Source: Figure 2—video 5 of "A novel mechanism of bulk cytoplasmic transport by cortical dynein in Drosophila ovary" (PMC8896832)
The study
The authors study the Drosophila ovary, where nurse cells supply the growing oocyte through cytoplasmic bridges called ring canals. They ask what the minus-end directed microtubule motor dynein does in this supply.

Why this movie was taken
It compares nurse cells of a control egg chamber with nurse cells in which dynein heavy chain is knocked down in the germline (Dhc64C-RNAi, with a maternal Gal4 active after germline cell division and oocyte specification). Tubulin carries tdMaple3, a photoconvertible tag. A small area was illuminated through a 405 nm filter for 10-20 s, so that tubulin located there was converted; the converted signal is shown in white on black. Live spinning disk confocal imaging, two panels side by side, after a title card. Left is probably control and right Dhc64C-RNAi, following the paper's figure order, but no genotype label is visible in the frames seen. A clock in seconds is printed on each panel and reads 1200 sec at the end. Scale bars 20 µm.

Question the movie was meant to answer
How do the labelled microtubules in nurse cells behave over time, and does this differ when dynein is knocked down?

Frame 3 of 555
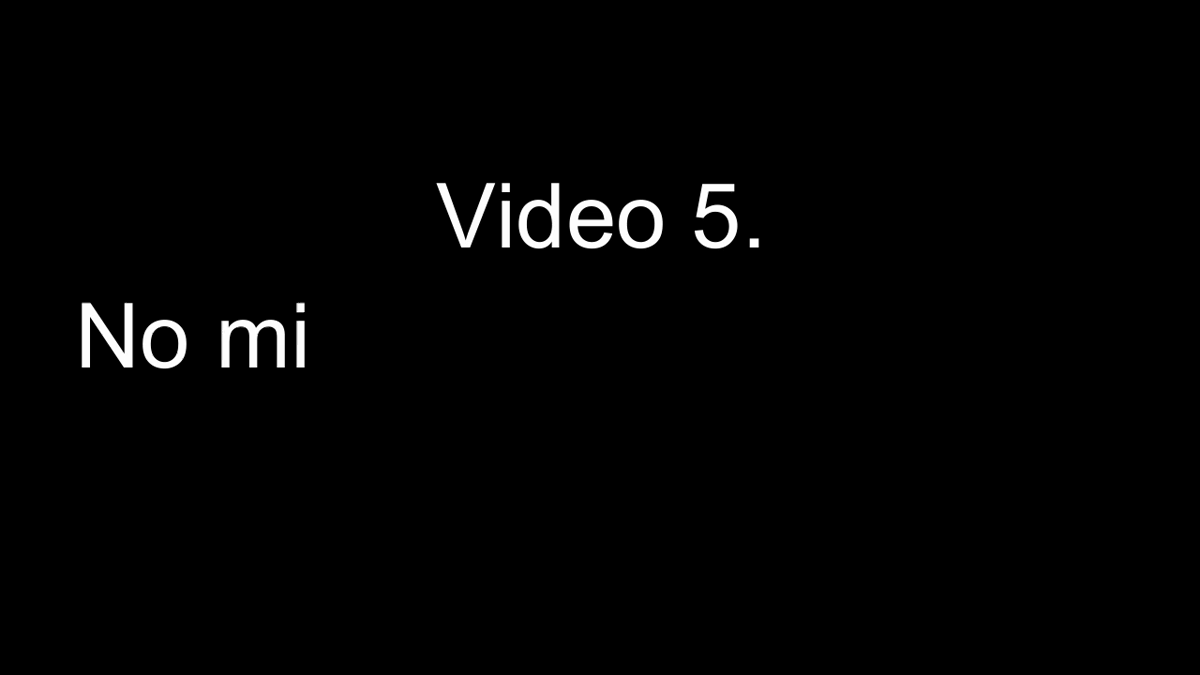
The Drosophila germline cyst consists of fifteen nurse cells and one oocyte, sisters from incomplete divisions that remain joined by ring canals. The polyploid nurse cells make mRNA, protein and organelles and pass them through these canals to the oocyte, which is largely transcriptionally quiet. Microtubules run through nurse cell cytoplasm and ring canals, and dynein walks toward their minus ends. Dynein can carry cargo along a microtubule, but in other cells dynein anchored at the cortex also pushes the microtubules themselves.

The experiment asks whether nurse cell microtubules move, and whether dynein moves them. Converting tdMaple3-tubulin in a small area marks the local polymer along with free dimers. Transported microtubules should leave the area as distinct filaments, whereas freed or diffusing dimers should give a diffuse haze and could be built into microtubules elsewhere; bulk cytoplasmic flow would carry everything together. Because the knockdown begins after divisions and oocyte specification, it should largely spare dynein's earlier roles there.

No cells are visible yet: this frame is a title card with its sentence still incomplete, so it says nothing about the state of the microtubules in either genotype.

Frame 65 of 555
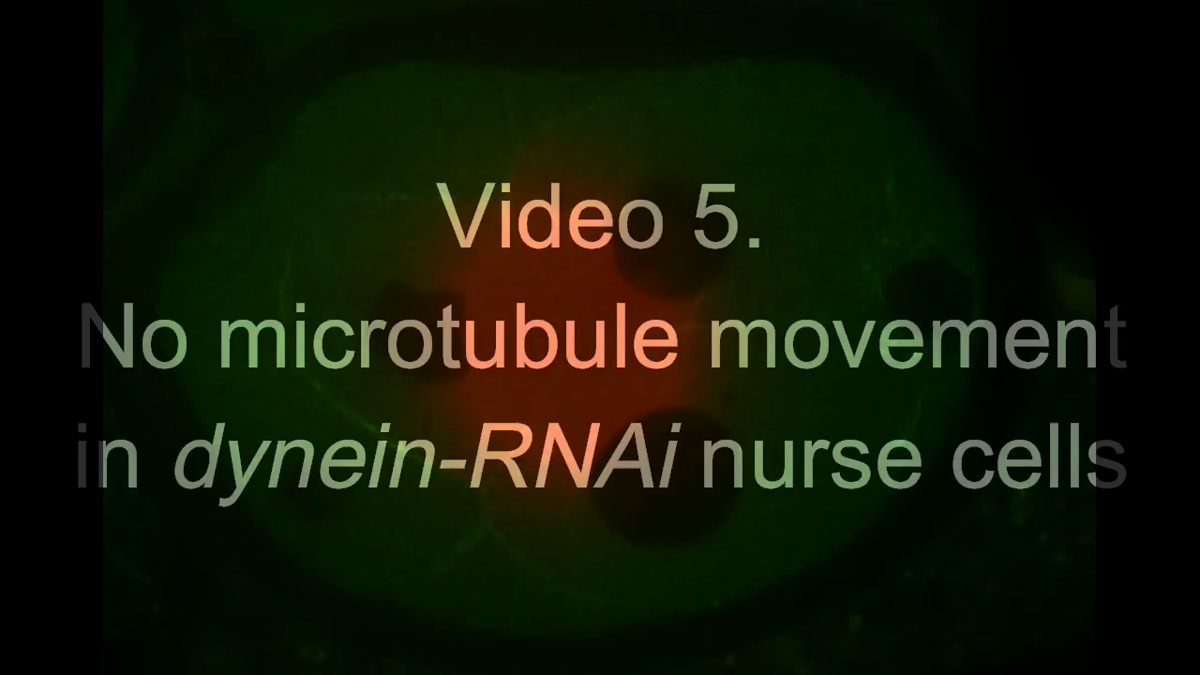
The germline cytoplasm now carries two tubulin populations. Unconverted tubulin fills the egg chamber, while converted tubulin is concentrated in a central patch among several nurse cell nuclei. These large nuclei appear as dark discs because tubulin is kept out of them, as expected for polyploid cells with intact nuclear envelopes. A dark rim around the germline is probably the follicle cell layer, which would make little of the tagged tubulin if its expression is germline-driven. Faint linear signals within the chamber could be microtubules near nurse cell borders.

The converted patch is a haze with soft edges, and no separate filaments can be made out in it. Free dimers probably contribute, since they diffuse quickly, along with converted polymer out of focus, so its spread alone is not evidence of transport.

This is one image fading in beneath the title, without a genotype label, so it shows no motion. The completed title states the authors' conclusion, that microtubules do not move after dynein knockdown; the time series has yet to show it.

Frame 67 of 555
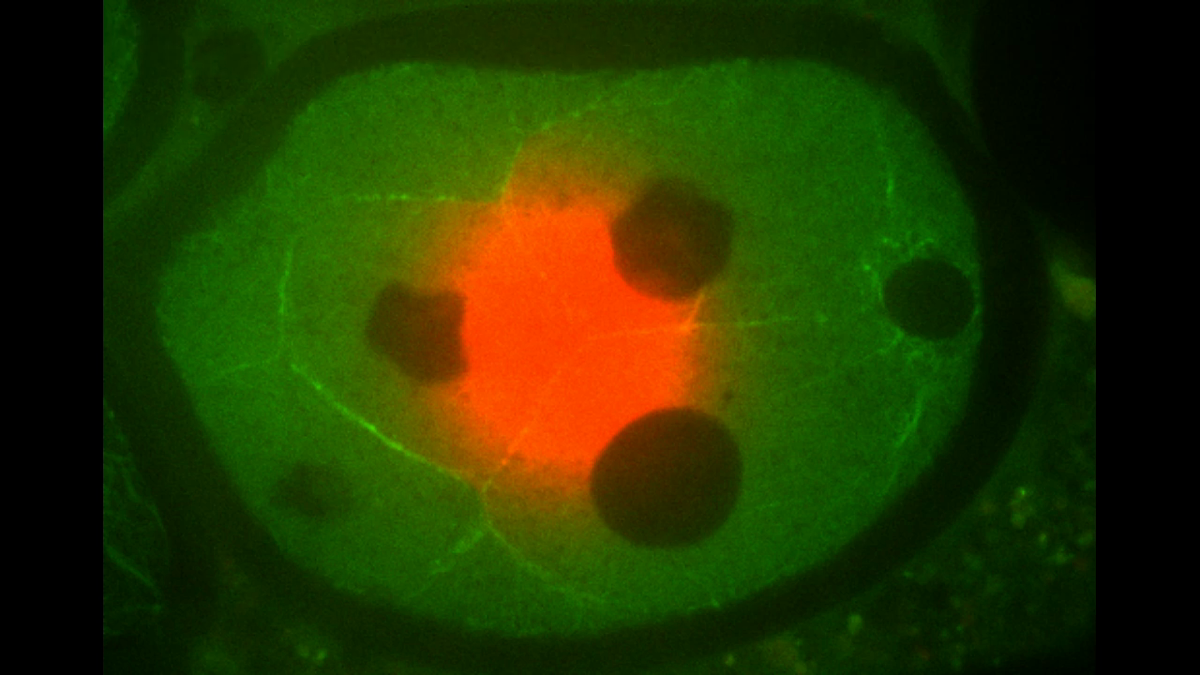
The nurse cells hold much of their resolvable tubulin polymer along their shared borders, where bright, partly beaded lines meet at cell junctions. These are probably cortical microtubules, so the faint lines noted earlier are now better supported. If dynein is anchored at that cortex, this is where it could push on them.

The converted patch spans several cells, since faint border lines cross it and meet near its centre. Around the patch, a weaker haze of converted tubulin fades into the cytoplasm and steps down at one upper border. That fits free dimers spreading within a cell and being held back by its membrane, though scattered conversion light could contribute.

At one end, a tubulin meshwork surrounds a smaller, round nucleus flanked by border-like lines. This cell may be the oocyte, so not every nucleus here need be a nurse cell's.

Only the title faded away; structures kept their positions, so dynein's effect remains untested.

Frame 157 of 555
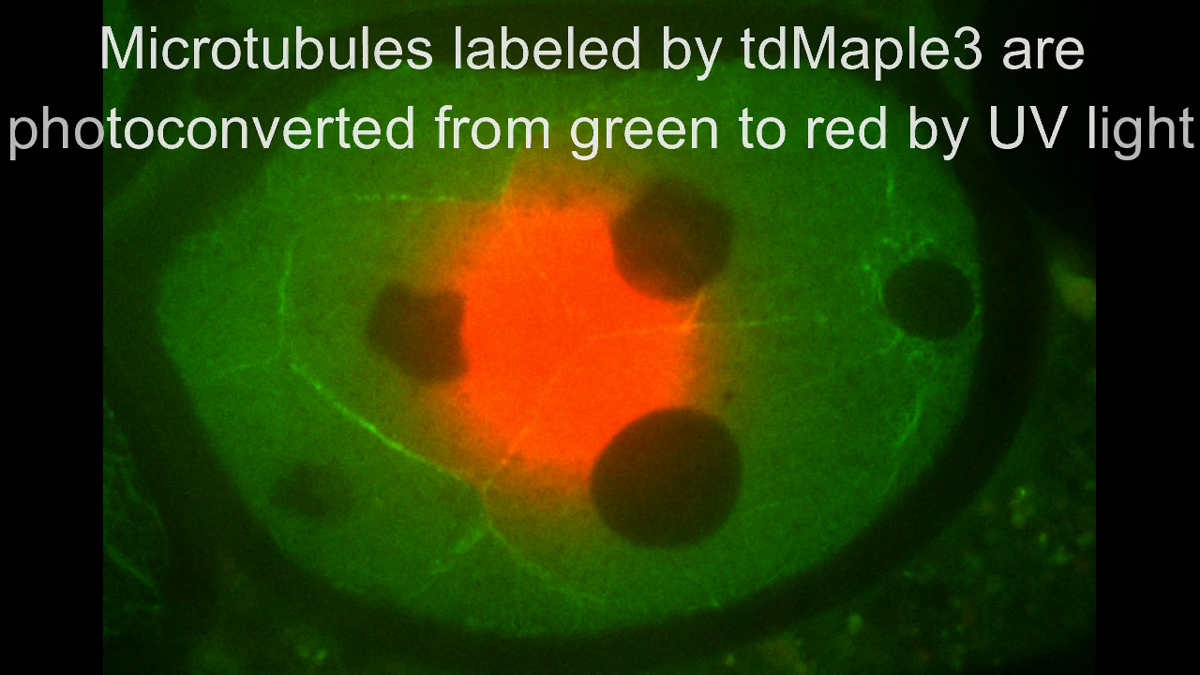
The egg chamber did not change: the nuclei, the border microtubules, the meshwork around the presumed oocyte nucleus and the edge of the converted patch all hold exactly the same positions. Even free dimers, which should spread within seconds, have not moved, so this is a single image held under a caption rather than evidence that the microtubules are stationary.

The caption describes the conversion step. In Maple-type proteins, violet light cuts the protein backbone beside the chromophore irreversibly, so each converted tubulin keeps its mark whether it stays in a microtubule, is released or is built into another. The caption speaks of labelled microtubules, but light cannot select polymer over dimer, and the patch still shows mostly haze. Converted filaments found outside it later could therefore have been transported there or assembled there from marked dimers; following a filament as it moves would separate the two.

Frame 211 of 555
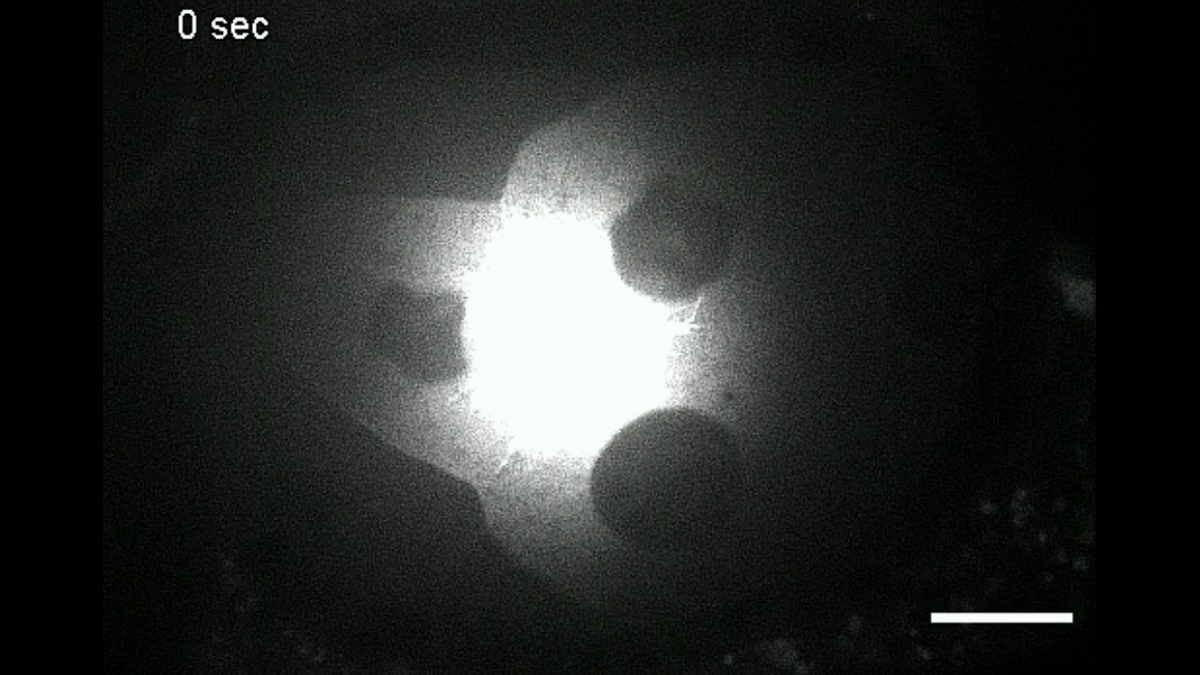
Converted tubulin has already spread through the nurse cells touched by the violet light, and their membranes hold it in. Seen alone, its haze drops abruptly along the upper and lower-left nurse cell borders. Scattered conversion light should cross a membrane without such a step, so these edges favour free dimers diffusing during the 10-20 s illumination, enough in other cytoplasm to travel around ten micrometres or more. The cell beyond the lower-left border stays dark, so little has reached it, either because it shares no ring canal with the marked cells or because passage is slow.

Short converted filaments are now distinguishable at the patch edge, beside a nucleus and near the lower junction. They lie on the border lines seen earlier, so they are probably cortical microtubules marked in place.

The clock stays at 0 sec and nothing moves: this is the starting state of one unlabelled egg chamber, and the saturated centre could hide many more filaments.

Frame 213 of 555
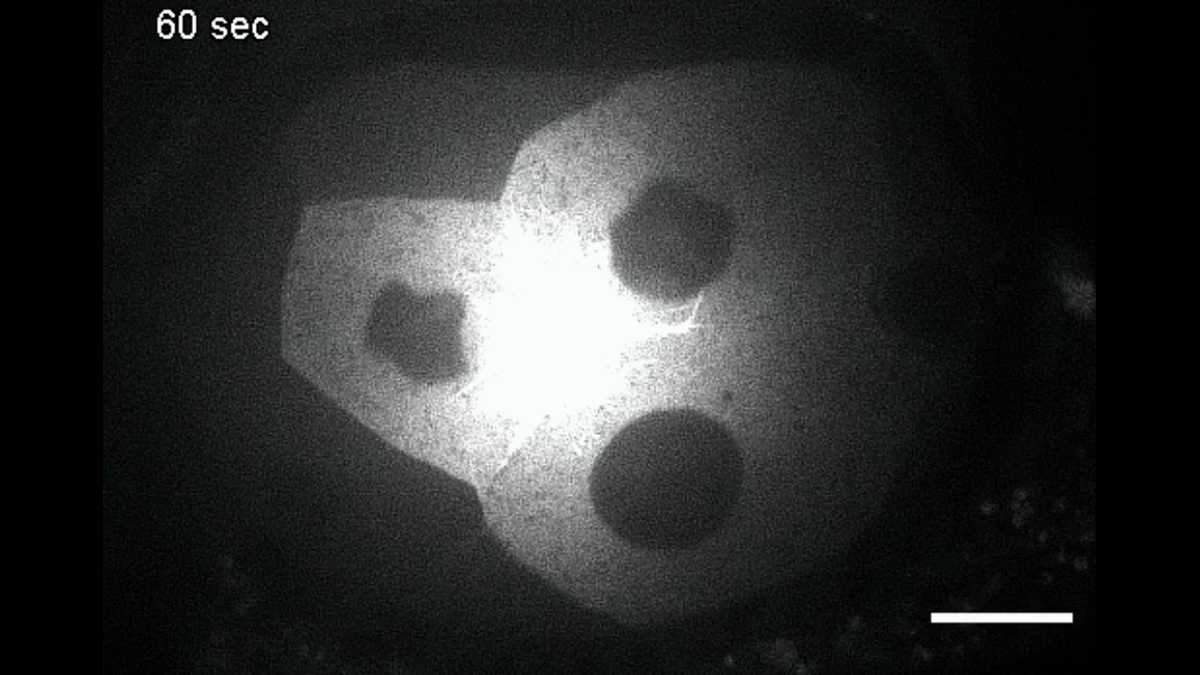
Free tubulin dimers have now spread through much of the illuminated nurse cells, while polymer stays closer to where it was marked. In one 60 s step the saturated centre shrinks and the haze reaches the far border of the left-hand cell, about 25 µm from the original patch. Diffusion at several µm²/s, as measured for tubulin in other cytoplasm, would suffice without motors or flow. The haze stops sharply at membranes and the nuclei still exclude it. The lower-left neighbour stays dark and the upper-left cell is only faintly lit, so any exchange through ring canals is slower than mixing within a cell.

As dimers leave, converted filaments stand out along the border beneath the upper nucleus and at the lower junction. Their visible ends keep roughly their places, so greater exposure is probably clearing haze rather than growth. One interval shows no clear filament transport, but cannot establish immobility or identify the genotype.

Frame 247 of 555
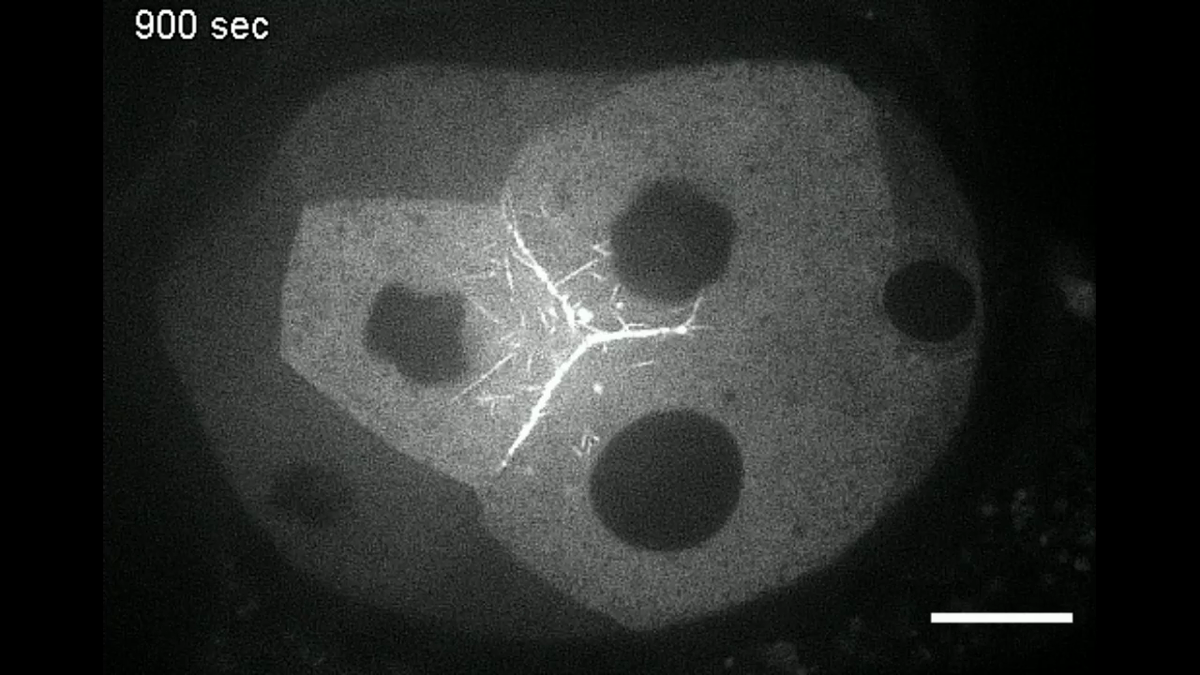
The nurse cell microtubules stay where they were marked, while free tubulin dimers keep mixing around them. As the haze thins, converted polymer appears as thick bundles on the three borders meeting at the junction, with separate filaments in the nearby cytoplasm. From 240 to 900 sec the border bundles, the filaments beside the left-hand nucleus and the small cluster above the lower nucleus show no clear displacement, so neither motor-driven sliding nor bulk flow carries them away. Their persistence for over ten minutes also suggests slow turnover. Few marked filaments appear elsewhere, perhaps because the converted dimers are diluted.

The haze evens out across the two right-hand nurse cells and reaches the presumed oocyte. The lower-left cell, previously dark, gradually brightens around its dark nucleus, supporting slow passage, probably through ring canals. Diffusion could explain this, so exchange continues without visible microtubule transport. Immobility fits the title's dynein knockdown claim, but the genotype is unlabelled and the comparison remains to be seen.

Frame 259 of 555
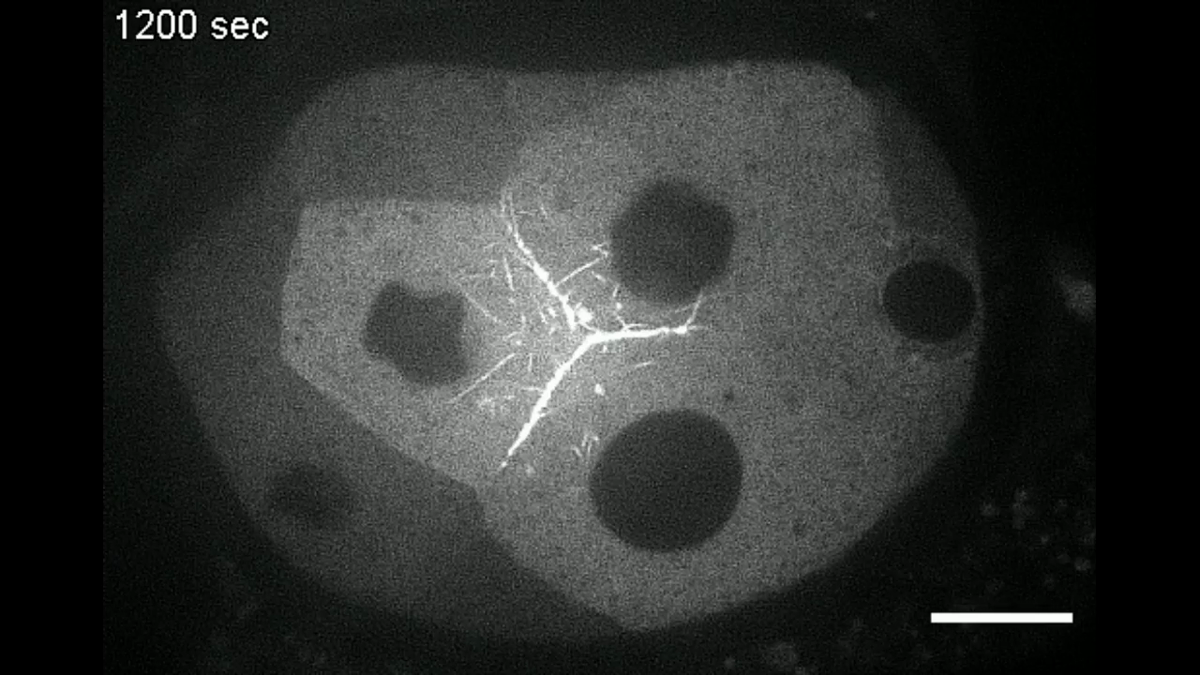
The nurse cell microtubules remain anchored to the end of this 20-minute record. From 900 to 1200 sec, the three border bundles and the long filament beside the left-hand nucleus stay within about a micrometre of where they were. Dynein typically moves at hundreds of nanometres per second, so sustained sliding of these structures would have carried them tens of micrometres or more. The loose cluster above the lower nucleus changes shape slightly without leaving, which suggests local jostling or partial turnover rather than directed transport.

The free dimers are now close to evenly mixed within each marked cell, yet the steps at the upper and lower-left membranes persist. Exchange between sister cells is therefore still much slower than mixing inside one. A few faint spots beside the presumed oocyte nucleus could be polymer built from converted dimers that diffused there.

This stillness could reflect lost dynein force, strong crosslinking or both; the other genotype must decide.

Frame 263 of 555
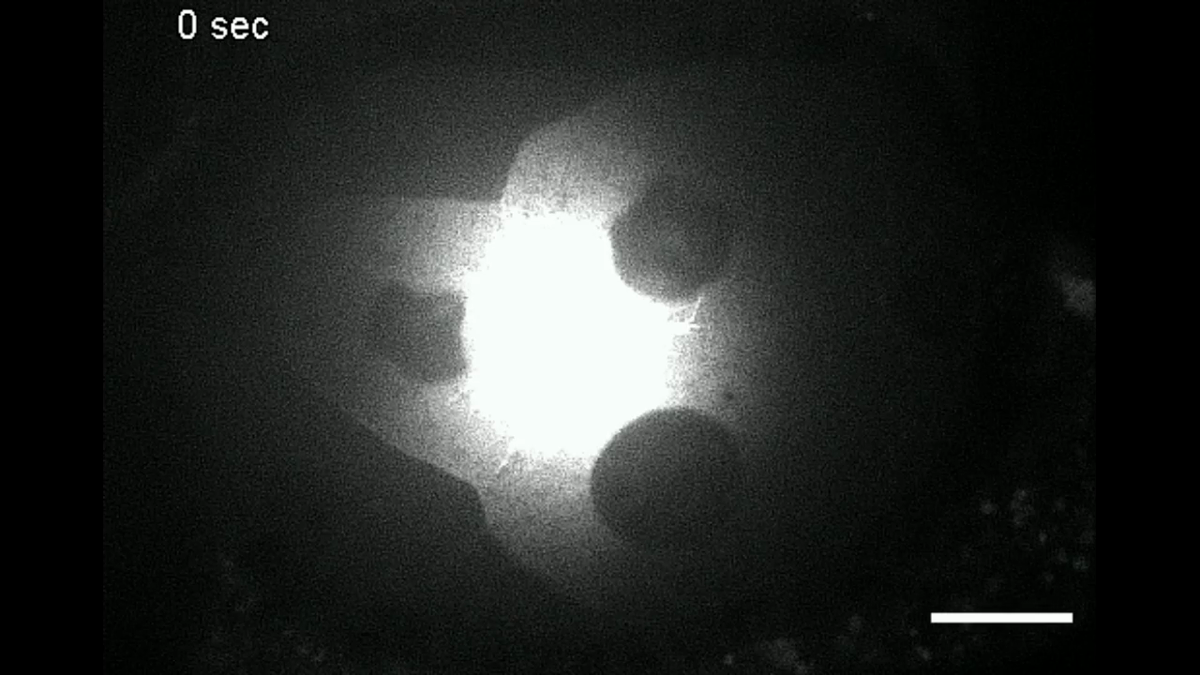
The egg chamber has not gathered its dimers back into the patch: the clock returns from 1200 to 0 sec, and the same nuclei and membrane edges reappear, so this is a replay of the same cells and not the second genotype.

Seeing the end beside the start does sharpen the case for immobility. The forked filament tip beneath the upper nucleus and the short filament at the lower junction, both visible at 0 sec, coincide with the ends of two border bundles at 1200 sec. These bundles neither slid nor clearly lengthened over 20 minutes, so their emergence was mainly the clearing of free dimers. A small tubulin-excluding spot between the nuclei, probably an organelle or vesicle, also appears in the same place at both times, which argues against net cytoplasmic flow there. Dimer spread therefore fits diffusion through a largely stationary cytoplasm. Whether dynein normally drives movement still needs the other genotype.

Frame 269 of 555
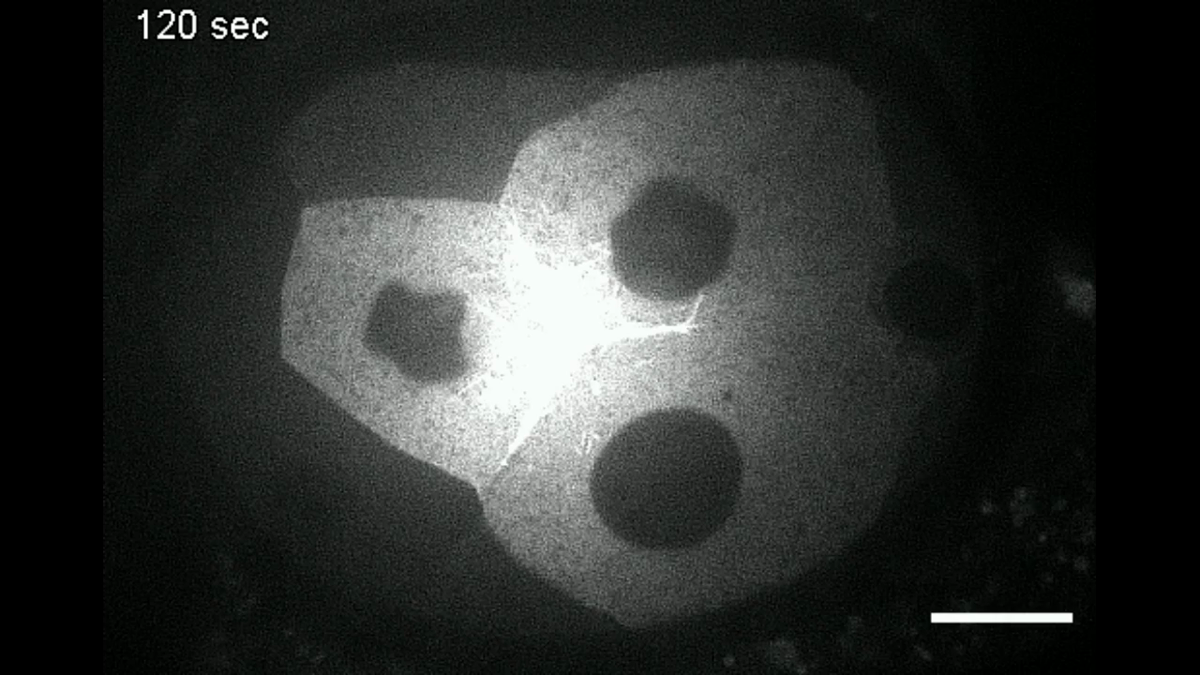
The nurse cells even out their free tubulin over a few minutes, while the polymer stays where it was marked. This replay adds the 120 sec time point: in the first minute dimers reach the left-hand cell's far membrane, and by the second that cell has gained most of the signal it will reach. The larger right-hand cytoplasm lags, with its far side only about half way through its rise at 120 sec. Later arrival over a longer distance fits diffusion; steady flow should also have displaced the tubulin-excluding spot, which stays put.

The right-hand and lower border bundles, the forked tip and the cluster above the lower nucleus are exposed by 120 sec, while the upper-left bundle still merges with the haze. The cluster lies at the original patch edge, so it was probably marked in place.

The presumed oocyte nucleus is already faintly outlined, so some converted tubulin seems to have reached the cytoplasm around it, although out-of-focus haze may contribute. Beyond the forked tip no step separates the two right-hand cells, either because both were marked equally or because they connect there. The other genotype has not appeared.

